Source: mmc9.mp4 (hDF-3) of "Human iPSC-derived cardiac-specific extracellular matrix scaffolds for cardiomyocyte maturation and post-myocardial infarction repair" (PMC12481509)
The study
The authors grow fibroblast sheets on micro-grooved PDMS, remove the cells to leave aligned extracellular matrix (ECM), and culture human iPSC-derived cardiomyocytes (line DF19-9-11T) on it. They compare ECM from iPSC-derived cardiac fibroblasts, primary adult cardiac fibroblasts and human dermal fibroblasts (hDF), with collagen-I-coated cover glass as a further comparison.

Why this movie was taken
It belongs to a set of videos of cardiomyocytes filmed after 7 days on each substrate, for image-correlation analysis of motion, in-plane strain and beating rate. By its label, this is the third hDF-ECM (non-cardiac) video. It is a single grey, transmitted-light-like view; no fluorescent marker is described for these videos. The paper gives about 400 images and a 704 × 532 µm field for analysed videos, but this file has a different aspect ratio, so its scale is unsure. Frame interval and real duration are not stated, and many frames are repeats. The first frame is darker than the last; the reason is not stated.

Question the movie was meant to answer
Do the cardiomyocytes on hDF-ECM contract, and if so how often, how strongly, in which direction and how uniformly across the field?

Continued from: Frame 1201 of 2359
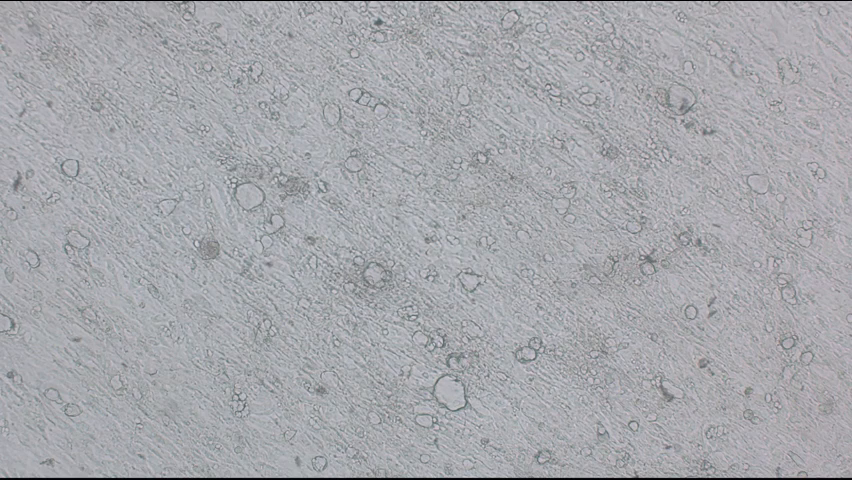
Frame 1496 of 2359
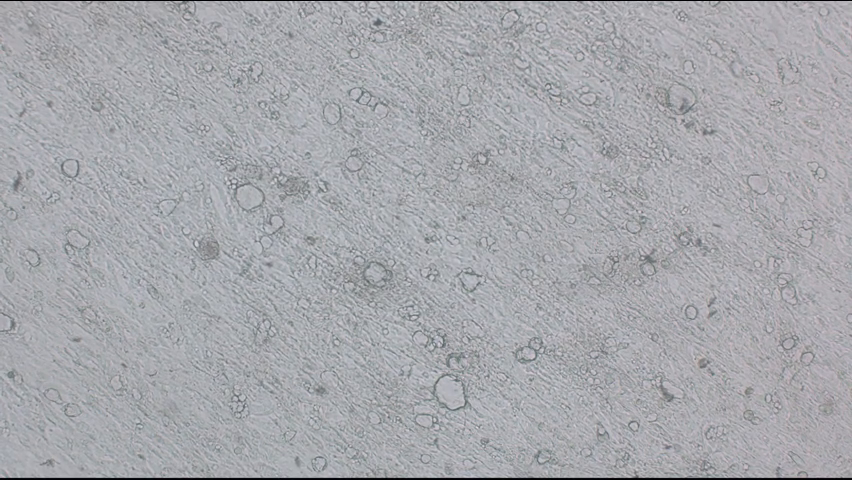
The cardiomyocytes contract six times, beginning near frames 1249, 1293, 1341, 1389, 1445 and 1481, and the layer is completing its relaxation at the end. At each beat the displacement across the oblique texture is about twice that along it. Neighbouring strips that run parallel to the texture narrow and widen, while length along it changes little.

That is not what one free cell shortening along its own axis would do. In a continuous aligned sheet, cells joined end to end pull on each other at the same moment, so tension may rise with little shortening along the axis, and stronger strips may squeeze or stretch their weaker neighbours sideways. Alternatively, the visible texture may follow the matrix rather than the myofibrils. The granular body rides with the sheet and neither spreads nor breaks up, which fits a dead cell or aggregate attached to it.

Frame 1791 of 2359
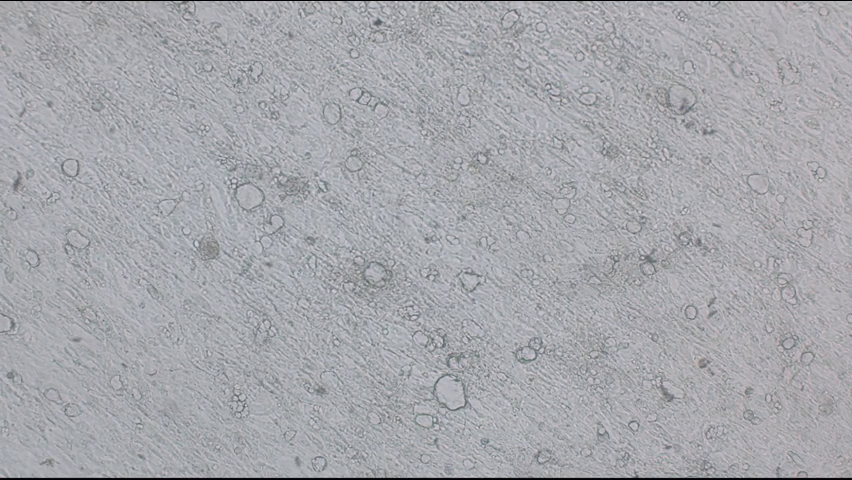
The cardiomyocytes contract six times, beginning near frames 1529, 1577, 1629, 1677, 1733 and 1781, and the interval ends during the last one. The ring surrounded by granular material and the large gap-like outline nearer the granular body shift in opposite senses at every beat, mostly across the oblique axis, and separate again to their resting spacing.

Local deformation is typically a few tenths of a percent and reaches about 1%. In an earlier study of the same iPSC line on matrix from iPSC-derived cardiac fibroblasts, the principal strain variation was 0.005 ± 0.004 (PMC10669368), so the two are of the same order, though measured differently. The vesicle clusters are carried along without visibly swelling or fusing. The small amplitude explains why the sheet looks still by eye, and it could reflect immature sarcomeres, stiff anchorage or cells pulling against one another.

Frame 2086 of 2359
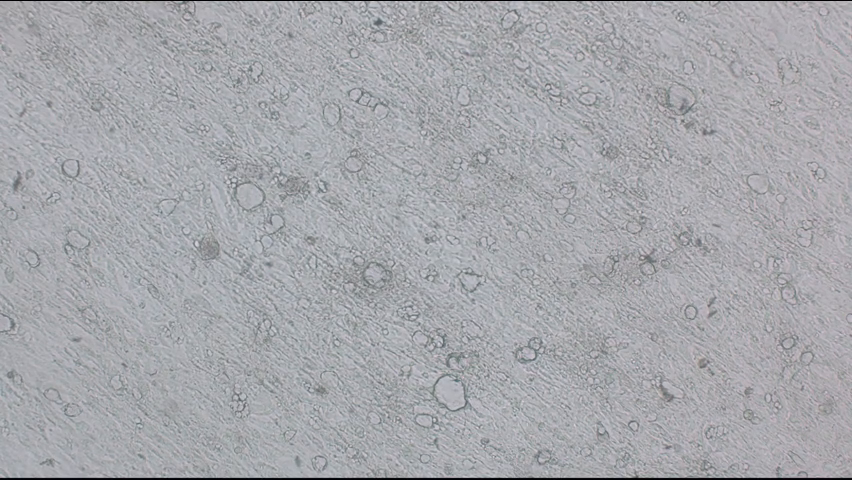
The cardiomyocytes contract six times, beginning near frames 1829, 1881, 1929, 1977, 2033 and 2081, and the interval again ends with the layer contracted. The strength of the contractions has stayed nearly constant through the movie so far, and their spacing still averages about fifty frames with modest beat-to-beat variation, so neither fatigue nor a drift in rate is apparent.

The isolated ring near the field margin, the triangular and large round outlines and the granular body come back to their resting places after each complete beat. Stable force and complete relaxation imply that calcium release and clearance remain balanced, that the coupling between cells persists and that adhesion to the dermal-fibroblast matrix bears the load. One field cannot show whether this matrix helps or merely permits the beating.

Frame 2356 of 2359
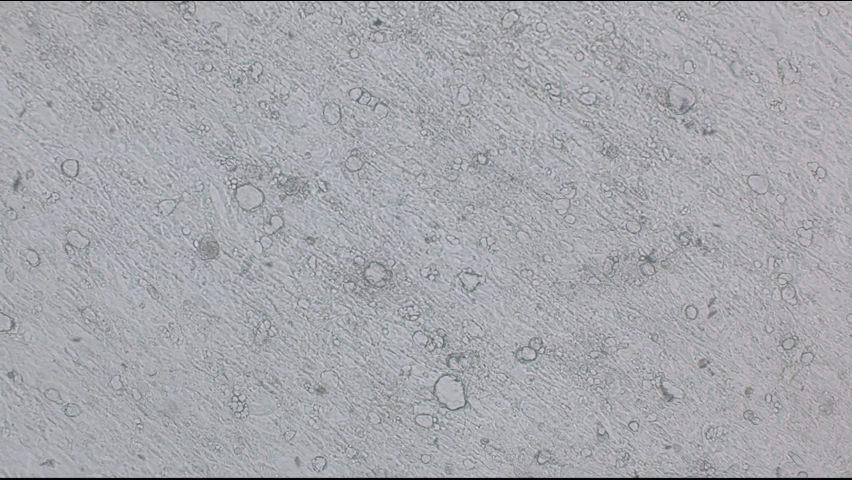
The cardiomyocytes contract five more times, beginning near frames 2129, 2181, 2237, 2285 and 2333, and end the movie at rest. The curved outline beside the large one, more open at some moments and more closed at others, fits these beats, since it and its neighbours are pulled and released together.

That makes 48 contractions in the movie, about one every 49 frames, with nearly equal strength and the same spatial pattern from first to last. The layer is thus a spontaneously active, largely synchronous sheet whose motion is small, uneven from place to place and directed mostly across the visible oblique texture. It shows no contracture or detachment. The real rate still needs the frame interval, and one field cannot rank the dermal-fibroblast matrix against the cardiac ones.

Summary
Human iPSC-derived cardiomyocytes were on aligned matrix left by dermal fibroblasts. In such cells, an action potential normally admits calcium, the sarcoplasmic reticulum releases more, and myosin shortens the sarcomeres. Gap junctions can spread the impulse, and integrins pass the pull to the matrix. Real time is not given, so I use frame numbers.

The layer looked nearly continuous and shared an oblique axis, probably guided by the matrix. It contracted first at about frame 25, relaxed by about 41, contracted again at about 77 and went on to the end: 48 contractions, about one every 49 frames. Each shortened the sheet within a few frames and relaxed over the next ten to twenty, so the cells were contracted for about 30% of the time. The movements are small: typically one or two hundredths of the large outline's width, and about a twentieth where they are largest. Many single moments fall between beats and look unchanged. From frame 1 to about 71 the field also brightened, more likely an exposure or lamp change than a cell response. The resting shape was regained after each beat, without contracture or detachment.

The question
Yes, the cardiomyocytes on hDF matrix contract, spontaneously and repeatedly. How often: one beat per 49 frames on average, spaced about 36 to 56 frames apart; beats per minute cannot be given without the frame interval. How strongly: local deformation is mostly a few tenths of a percent and reaches about 1%, with beat-to-beat strength nearly constant. In which direction: displacement across the visible oblique texture is about twice that along it, with adjacent strips moving in opposite senses. How uniformly: nearly the whole field moves in step, but by very different amounts, most between the granular body and the grape-like vesicle clusters. Shortening appears to begin near the margin with the three joined rings and to cross the field within a few frames; this order is tentative. Such small strains resemble the 0.005 ± 0.004 reported for the same iPSC line on matrix from iPSC-derived cardiac fibroblasts (PMC10669368), though the measures differ. One field cannot rank the dermal matrix against the others.

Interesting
1. The sheet deforms mostly across its visible alignment rather than along it. Cells joined end to end may hold each other at nearly fixed length while uneven strips push and pull sideways, or the texture may follow the matrix and not the myofibrils. The direction is well measured; the cause is a guess. α-Actinin staining of the same field, and freeing one edge of the sheet, would test this.

2. The beats are nearly equal in strength and repeat the same pattern, although their spacing varies. This suggests fixed anchorage and coupling with a less regular pacemaker. Repeated frames blur the spacing somewhat. Fast calcium or voltage imaging, with pacing, would locate the pacemaker and show whether the apparent spread is an electrical wave.

3. Grape-like and chained vesicle-like bodies, rounded outlines and the granular body ride with the beating sheet without visibly swelling, fusing or tearing away. They are therefore attached to it, but could be vacuoles, lipid droplets, gaps or dead cells. Attachment is fairly certain, identity is not. Lipid, viability and troponin T stains with z-stacks would separate these.

